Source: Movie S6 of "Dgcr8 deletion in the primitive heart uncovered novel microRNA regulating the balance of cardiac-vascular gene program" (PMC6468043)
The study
The authors delete Dgcr8, a gene needed to make microRNAs, in the Mesp1 cardiovascular progenitor lineage of mouse embryos. They study the embryonic heart cells and put single microRNAs back into them to test what each one does.

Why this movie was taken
It belongs to the add-back experiments. Hearts from E9.5 Dgcr8 conditional knockout (cKO) embryos were dissociated into small clusters, plated on Matrigel, transfected after 24 h with miR-541 mimic (50 nmol/L) and imaged 48 h later. Green is Fluo-4 AM, a dye that brightens when cytosolic calcium rises. Single panel, widefield fluorescence, 20× objective; the methods give 100 ms per frame. The printed clock runs from 0 to 32.34 s. A scale bar is drawn but its length is not stated. Other conditions were filmed separately.

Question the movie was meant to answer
How does calcium behave over time in cKO heart cells given miR-541?

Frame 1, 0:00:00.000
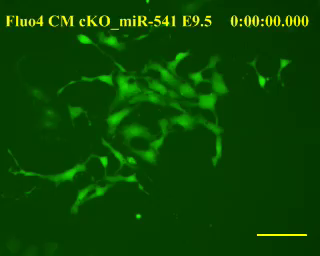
These are heart cells from an E9.5 mouse embryo, when the heart tube is already beating. In normal embryonic cardiomyocytes, each action potential opens voltage-gated calcium channels, and calcium released from the still immature sarcoplasmic reticulum adds to that influx. SERCA and the sodium-calcium exchanger then clear it. Gap junctions pass the excitation on, so coupled cells flash together at each beat. Without Dgcr8, primary microRNA transcripts are not processed, so canonical microRNAs are lost in the Mesp1 lineage. The miR-541 mimic bypasses that step, and the recording asks what calcium rhythm these cells produce with this one microRNA supplied.

The cells have attached and spread on Matrigel as a loose network: a core of flattened, overlapping cells with gaps between them, and spindle-shaped or branched cells reaching outward on thin processes. Many touch, so electrical coupling is possible, while a few at the edges appear isolated. Some may be non-myocytes, since Fluo-4 loads any living cell. Fluo-4 signal is moderate in most cell bodies and differs between cells, but cell thickness and dye loading also set it, so one frame cannot separate resting calcium from a transient. The coming frames must show whether it rises and falls, and whether neighbours do so together.

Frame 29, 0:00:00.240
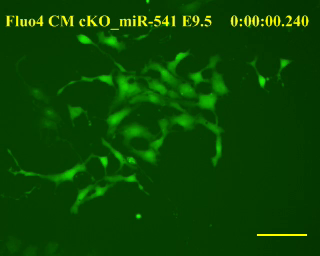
The coupled heart cells are probably clearing calcium from a transient that was already near its top when recording began. Over this quarter of a second Fluo-4 signal falls by about 8% in the large core cell, by nearly as much in the elongated cells beside it and by about 5% in the squarish cell. The isolated pair falls by no more than 2 or 3% and the separate triangular cell stays level, so dye bleaching or dimmer illumination would not explain the core's decline.

In embryonic cardiomyocytes generally, calcium rises within tens of milliseconds and takes a few hundred to clear, so a decline of this speed fits removal by SERCA and the sodium-calcium exchanger. The touching cells fall together, as coupled cells would, and no wave passes between them. No cell visibly shortens.

One partial decline cannot establish a rhythm. If it belongs to a beat, the core should reach a low and then rise again together. It says nothing yet about what miR-541 does.

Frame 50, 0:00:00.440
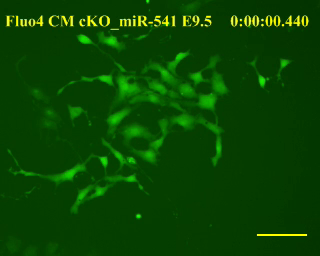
The core heart cells continue to clear calcium and approach their low between beats. Fluo-4 signal drops another 3 to 4% in the large cell, the elongated cells and the squarish cell, making about 12% in the large cell since recording began, while the separate triangular cell stays level and the isolated pair changes little. The fall is slowing, as expected when SERCA and the sodium-calcium exchanger bring calcium down toward the level where removal balances leak and influx.

The core is therefore not silent: it has probably just finished a transient and is in diastole. An E9.5 mouse heart in the embryo beats roughly twice a second (109 to 125 beats per minute in PMC3229565), so at that pace another rise would be due about now. Dissociated embryonic cardiomyocytes often beat more slowly, and pacemaker cells may still be depolarizing toward threshold. No cell shortens visibly.

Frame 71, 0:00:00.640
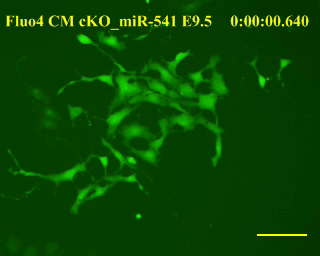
The coupled core cells fire a calcium transient. Fluo-4 signal rises by about 23% in the large cell at one end of the core, by about 25% in the elongated cells beside it and by about 11% in the squarish cell at the far end, and the spindle-shaped cell attached by a long process joins in. The ring-shaped cell rises by about 10%. The triangular cell nearby changes by under 2%, which rules out a change in illumination. The isolated pair brightens weakly at the same time, by about 6%, either from its own calcium or from some link to the core that cannot be seen.

The core cells brighten together within one 0.2 s step, too quickly to show which fired first. That timing fits an action potential spreading through gap junctions, with calcium entering through voltage-gated channels and probably released from internal stores as well. A slow diffusing calcium wave would more likely show a moving front.

The falling signal before it now reads as the decay of the previous beat and a brief diastolic pause. No clear shortening accompanies the rise.

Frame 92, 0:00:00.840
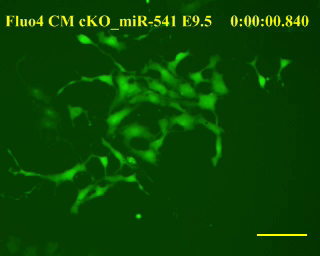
The core heart cells begin clearing calcium from the transient that rose by 0.64 s. Fluo-4 signal falls by about 7% in the large cell and the elongated cells beside it but only by about 2% in the squarish cell and the ring-shaped cell, while the isolated pair and the triangular cell stay level. Roughly 60% of the rise in the large cell still remains.

A rise within one step followed by a slower fall fits brief calcium entry, probably with some store release, and then removal through SERCA and the sodium-calcium exchanger. The thick squarish cell lags in its relative fall, perhaps because it clears calcium more slowly or because a bright resting signal hides the change. The peak may have fallen between samples, so its true height is unknown.

The fast shared rise with slower decay is what a small beat would look like, though no cell clearly shortens. A repeat at a regular interval would be the real test of pacemaking.

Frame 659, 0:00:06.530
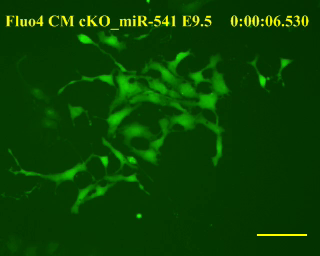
The core heart cells beat regularly through this interval, and the frame catches them just as they fire again. Fluo-4 signal rises together seven times, near 1.5, 2.3, 3.2, 4.1, 4.8, 5.5 and 6.5 s, with 0.7 to 1.0 s between rises. The last one lifts the large cell by about 30% within 0.1 s. The squarish cell rises by about 17% and the ring-shaped cell by about 13%, while the triangular cell stays nearly level.

The repeat supports spontaneous pacemaking: probably some cells depolarize to threshold, and gap junctions carry each action potential across the network so that touching cells open their calcium channels together. Between beats calcium returns to much the same low, so SERCA and the sodium-calcium exchanger keep pace and no overload develops.

The isolated pair also brightens weakly with most of these beats, so it may be loosely linked to the core or may by chance run at the same rate. No cell clearly shortens. Without the other conditions the rhythm cannot be credited to miR-541.

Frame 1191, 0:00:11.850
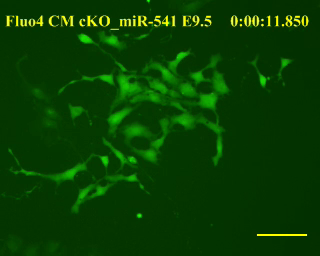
The heart cells keep beating at much the same pace, with calcium entry and removal in balance from one beat to the next. Core Fluo-4 signal rises together six more times, near 7.3, 8.3, 9.2, 10.0, 10.9 and 11.65 s, about 0.8 to 1.0 s apart, and the frame falls just after the latest peak. In that beat the large cell rises by about 25% and the ring-shaped cell by about 14%, while the triangular cell does not follow. A slow overall dimming also affects the cell-free background, so it does not show falling calcium.

The isolated pair rose with the core up to about 9.2 s but has since lost step. When the core fires near 11.65 s the pair dims slightly, then brightens about 0.2 s later. A pair that can drift against the core probably has its own pacemaker, and any link between them must be weak.

No cell visibly shortens. The cells keep their spread shape and their dye, which argues against acute membrane damage.

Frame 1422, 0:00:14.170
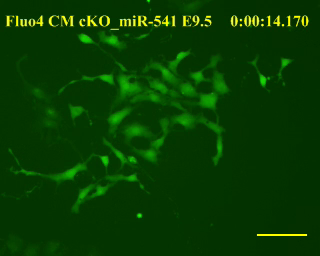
The core heart cells fire twice more and are in diastole at this frame. Fluo-4 signal rises near 12.55 s and again by 13.57 s, about a second apart; in the second beat the large cell gains about 24%. It then falls through 14.17 s, back near the low between beats, with no travelling front and no visible shortening. The spacing is at the slow end of what the core has shown, so the pacemaker rate varies somewhat from beat to beat.

The isolated pair brightens near 13.0 and 14.0 s, between the core's beats, and is slightly dim when the core is bright. Such alternation cannot come from illumination, and it shows that the pair now follows its own cycle.

The synchronous rise across touching cells suggests that gap junctions and voltage-gated calcium channels are working in the core, although neither is measured directly.

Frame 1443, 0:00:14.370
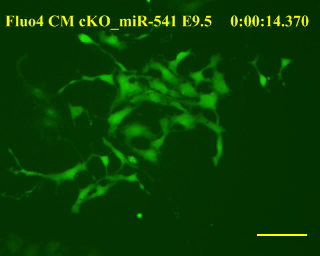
The core heart cells fire again, about 0.8 s after the beat at 13.57 s. Fluo-4 signal rises by 20 to 30% in the large cell and the elongated cells beneath it, and by about 11% in the squarish cell, within a single 0.2 s step. The ring-shaped cell rises by about 10%, the triangular cell does not change, and the isolated pair dims by about 6%. Because the pair moves the opposite way, neither illumination nor a general image change can produce this rise.

So fast a shared rise fits an action potential crossing gap junctions and opening calcium channels, probably with modest store release. No front crosses the network and no cell clearly shortens. Beats at 13.57 and 14.37 s after one near 12.55 s give intervals of about 1.0 and 0.8 s, as with a pacemaker that drifts in rate. The core should now dim as SERCA and the sodium-calcium exchanger clear the calcium.

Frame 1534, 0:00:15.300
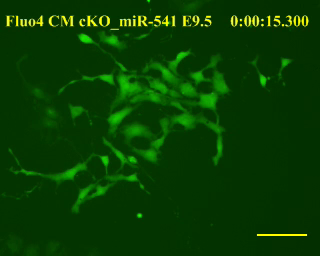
The core heart cells complete one full calcium cycle, from the peak at 14.37 s to the next at 15.30 s, which is why calcium seems to end where it began. Fluo-4 signal in the large cell falls by about 16%, in steps through 14.66 s to a low near 15.10 s, then climbs by about 17% within 0.2 s. The elongated cells, the squarish cell and, less strongly, the ring-shaped cell do the same, while the triangular cell stays level and the isolated pair does not share the timing.

The decay meets the expectation set at 14.37 s: SERCA and the sodium-calcium exchanger probably clear the calcium over most of a second before the next action potential arrives. The rise starts from a slightly higher level than the last one, so clearance may not have been quite finished when the next beat came. No front crosses the network and no cell clearly shortens.

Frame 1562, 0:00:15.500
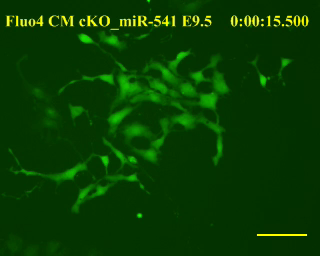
The core heart cells have begun to clear the calcium that rose by 15.30 s. Fluo-4 signal falls by about 6% in the large cell and the elongated cells and by about 2 to 3% in the squarish and ring-shaped cells, while the isolated pair and the triangular cell stay level. No front crosses the network and no cell shortens.

A modest fall in the first 0.2 s after the peak is what the earlier beats showed too, since calcium entry and release are ending while SERCA and the sodium-calcium exchanger take over. The decay should continue for several tenths of a second before the next rise. So short an interval adds little about how miR-541 affects these cells.

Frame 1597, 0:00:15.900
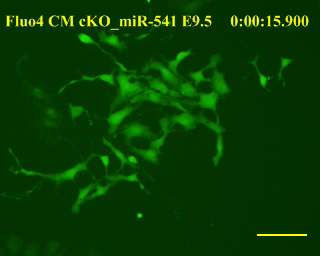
The core heart cells finish one transient and fire the next. Fluo-4 signal in the large cell falls by a further 13% to a low near 15.70 s and then rises by about 22% by 15.90 s. The elongated cells, the squarish cell and the ring-shaped cell follow the same course, and the triangular cell stays level. The isolated pair happens to rise at this beat as well, but it missed the core's timing in the beats just before, so it is not a reliable follower.

The core's recent rises, near 13.57, 14.37, 15.30 and 15.90 s, are 0.6 to 0.9 s apart. This last interval is the shortest so far, so the rate varies, as spontaneous pacemaking in small clusters often does. Even at this interval SERCA and the sodium-calcium exchanger probably bring calcium close to its usual low before the next action potential. No front crosses the network and no cell shortens.

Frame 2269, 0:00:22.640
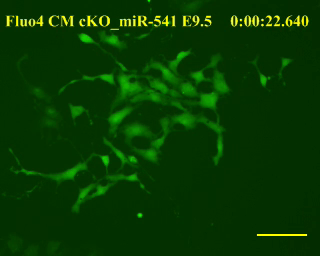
The core heart cells keep beating for the whole of this interval. Fluo-4 signal rises together seven more times, about 0.8 to 1.1 s apart. In the last of these, from 22.05 to 22.15 s, the large cell gains about 30%, the elongated cells rather more and the squarish and ring-shaped cells about 13% each, and all ease back by 22.64 s. A quick shared rise and slower fall fit brief calcium entry spread through gap junctions, then removal by SERCA and the sodium-calcium exchanger. No cell clearly shortens.

The isolated pair behaves differently. Its brighter cell loses about a fifth of its signal, against about 5% in the squarish core cell and none in the triangular cell, so field-wide bleaching does not explain it. Calcium falling in the pair, faster bleaching or dye loss are all possible. On top of that decline both cells of the pair brighten together near 18.4, 19.9 and 21.9 s, out of step with the core, so they probably fire their own slower transients.

Contacts and cell shapes persist, and there is no sign of calcium overload.

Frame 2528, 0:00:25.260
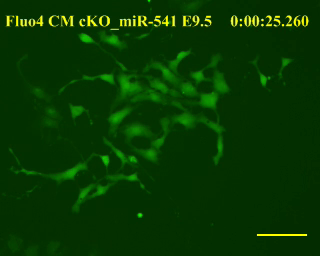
The coupled core cells fire twice in this interval, near 23.3 s and again between 24.17 and 24.37 s. In the second beat Fluo-4 signal in the large cell rises by about 30% within 0.2 s, with the elongated cells beneath it rising more and the squarish and ring-shaped cells rising by about 13% each. It then falls over roughly the next 0.9 s, returning to or slightly below its starting level by 25.26 s. The triangular cell follows by no more than 2%.

A fast rise with a slower fall fits an action potential opening calcium channels, probably with some store release, then clearance by SERCA and the sodium-calcium exchanger. The touching cells rise in the same step, as gap-junction coupling would produce. The intervals since 22.15 s, a little over 1 s, are at the slow end of this core's range.

The isolated pair brightens on its own near 24.6 s, about 0.2 s after the core, when the core is already fading, so it keeps a separate rhythm. No core cell clearly shortens, so contraction cannot be judged.

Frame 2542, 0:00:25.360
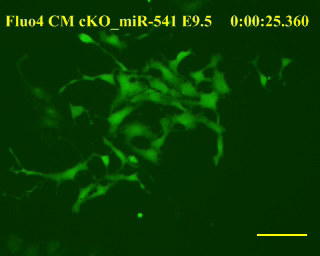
The coupled core cells fire again, about a second after the transient that rose between 24.17 and 24.37 s. Within a single 0.1 s step, Fluo-4 signal rises by nearly 40% in the large cell, by about 45% in the elongated cells beneath it and by 17 to 19% in the squarish and ring-shaped cells. The spindle-shaped cell attached by a long process rises by about 23%, so the excitation reaches along that process too. The isolated pair and the triangular cell stay nearly level.

So fast a shared rise fits an action potential crossing gap junctions and opening calcium channels, probably with some store release, rather than a slow diffusing calcium wave. Calcium had fallen to a low beforehand, so removal keeps pace with this rate, and the fuller recovery may help explain why this rise is among the largest.

The last four rises, near 22.15, 23.3, 24.37 and 25.36 s, are 1.0 to 1.2 s apart. This is slower than the embryonic heart in vivo, as is common after dissociation. No clear shortening is visible.

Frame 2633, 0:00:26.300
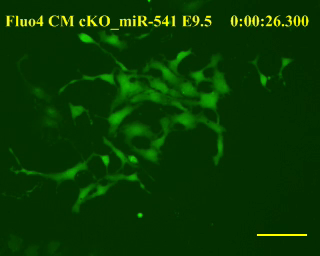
The coupled core cells complete one calcium cycle and start another, continuing their spontaneous beating. After the rise at 25.36 s, Fluo-4 signal in the large cell, the elongated cells beneath it and the squarish cell fades through 25.70 and 25.90 s to a low near 26.10 s. It then rises again by 26.30 s, by about 26% in the large cell and about 12% in the squarish cell. The ring-shaped cell follows with a smaller rise of about 9%.

Three successive rises, by 24.37, 25.36 and 26.30 s, lie about 0.95 s apart, near one beat per second. The slow fall fits clearance by SERCA and the sodium-calcium exchanger, and the fast shared rise fits an action potential crossing gap junctions.

The isolated pair does the opposite in mid-cycle: it brightens by about 12% near 25.90 s while the core is fading, then fades as the core fires. Its transients are therefore probably its own. No core cell clearly shortens.

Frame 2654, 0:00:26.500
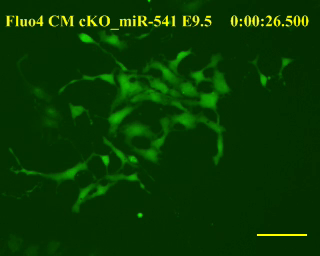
The coupled core cells hold their calcium near the top of the transient that began by 26.30 s. Fluo-4 signal is level in the large cell and the elongated cells and creeps up by 2 to 3% in the squarish and ring-shaped cells, so these reach their peak slightly later. The isolated pair stays level, no front crosses the network, and no cell clearly shortens.

At the top of a transient, calcium entry and release roughly match removal, so little change over 0.2 s is expected before SERCA and the sodium-calcium exchanger outpace them. The later peak in the squarish and ring-shaped cells may reflect slower calcium entry or release, or slightly delayed excitation, but one step is too coarse to tell. A pacemaker near one beat per second predicts a low around 27.0 s and another shared rise around 27.2 to 27.3 s.

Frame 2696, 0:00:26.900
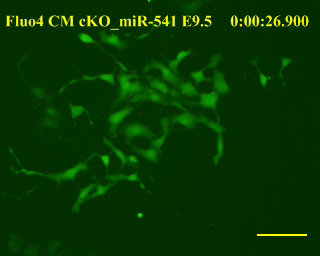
The coupled core cells clear calcium from the transient that rose by 26.30 s. Fluo-4 signal falls by about 18% in the large cell and the elongated cells beneath it, and by about 10% in the squarish and ring-shaped cells. Most of the drop comes by 26.70 s, with a further fall by 26.90 s. The isolated pair fades by only about 4% and the triangular cell stays nearly level, which argues against bleaching or dimmer illumination.

The fall over about 0.4 s, after little change up to 26.50 s, fits removal by SERCA and the sodium-calcium exchanger outpacing entry and release. The relative share of each cannot be read from this signal. It resembles the decay after 25.36 s, and it meets the first half of the prediction, a low near 27.0 s. The next shared rise is still needed to complete the cycle. No cell clearly shortens.

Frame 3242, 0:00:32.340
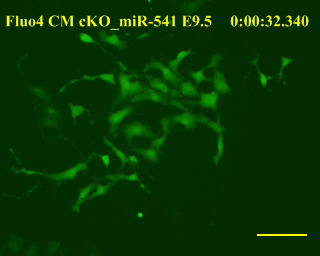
The coupled core cells beat to the end of the recording, which supports sustained spontaneous pacemaking. Fluo-4 signal rises together near 27.3, 28.15, 29.05, 30.05, 30.8 and 31.95 s, about 0.7 to 1.1 s apart. In the last beat the large cell rises by nearly 20% and the squarish and ring-shaped cells by about 10%, and all are back near their low at 32.34 s. The rise at 27.3 s meets the prediction made at 26.50 s.

Gap-junction coupling probably keeps the core in step, with SERCA and the sodium-calcium exchanger restoring calcium between beats. The last interval is one of the longest, so the rate still varies.

The isolated pair fires on its own schedule, with rises near 27.2, 28.6, 29.9, 31.1 and 32.25 s, about 1.1 to 1.5 s apart, and it is brightening while the core relaxes at the end. Its signal also partly recovers from its earlier decline, which bleaching or dye loss alone cannot do, so calcium in these two cells has probably risen again.

The core's transients remain small and no cell clearly shortens. Whether miR-541 changes their size or rate requires comparison with untreated cKO and control cells.

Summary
In embryonic heart cells, action potentials admit calcium through voltage-gated channels, stores may add more, and SERCA and the sodium-calcium exchanger remove it. Gap junctions let touching cells fire together. Here, the connected core of miR-541-treated cKO cells beats from the first frame to the last. Fluo-4 signal rises together about 36 times in 32.34 s, on average every 0.9 s (roughly 0.6 to 1.2 s), near 67 beats per minute. Each rise is complete within 0.1 to 0.2 s and fades over most of the interval. It reaches about 20 to 40% above the low in the large cell and the elongated cells, and about 10 to 15% in the squarish and ring-shaped cells. Cells joined by thin processes, including the attached spindle-shaped cell, follow the same beat. The separate triangular cell hardly changes, so illumination and image compression do not produce the rhythm.

The isolated pair is active too. Its two cells brighten together, in step with the core until about 9 s, then on their own schedule, about 1.1 to 1.5 s apart late on. No sustained overload, travelling wave or clear shortening appears.

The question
The movie answers it well for this cluster. The cKO cells given miR-541 show frequent, synchronous, small and brief calcium transients, somewhat irregular in interval, on a stable baseline apart from slow dimming. The clock advances steadily and each image is held for about 0.2 s, so the rate is reliable by that clock but the exact peak height and rise time are not. In the paper's companion recordings, an untreated wild-type cluster fires about every 2.6 s with large transients. An untreated cKO cluster fires only every 6 to 19 s with slow decay, and a cKO cluster given miR-1 fires every 6 to 9 s. The miR-541 cluster is thus the fastest and has the smallest transients. That fits miR-541 raising beating rate in cKO cells, but with one cluster per condition, and different cluster shapes and display settings, it is not proof.

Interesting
First, the isolated pair starts in step with the core and then drifts out of step. It may have been weakly linked by an unseen process, or the two rates may have matched by chance. Confidence that the pair later has its own rhythm is high; confidence in an early link is low. A gap-junction blocker, or cutting the processes during imaging, would test it.

Second, the pair's signal falls by about a quarter between about 15 and 24 s and then partly recovers, while the core dims much less. The recovery argues against bleaching alone, so its resting calcium probably fell and rose again. Confidence is moderate. A ratiometric dye, or a calcium-insensitive dye loaded alongside, would settle it.

Third, the transients are small and bring no clear shortening. At this fast rate, stores may have too little time to refill, or channel entry may dominate over store release; myofibrils may also be too immature to move attached cells. Confidence is low. Paced calcium recording at matched rates with brightfield motion tracking, a caffeine pulse to test stores, and sarcomere staining would distinguish these.

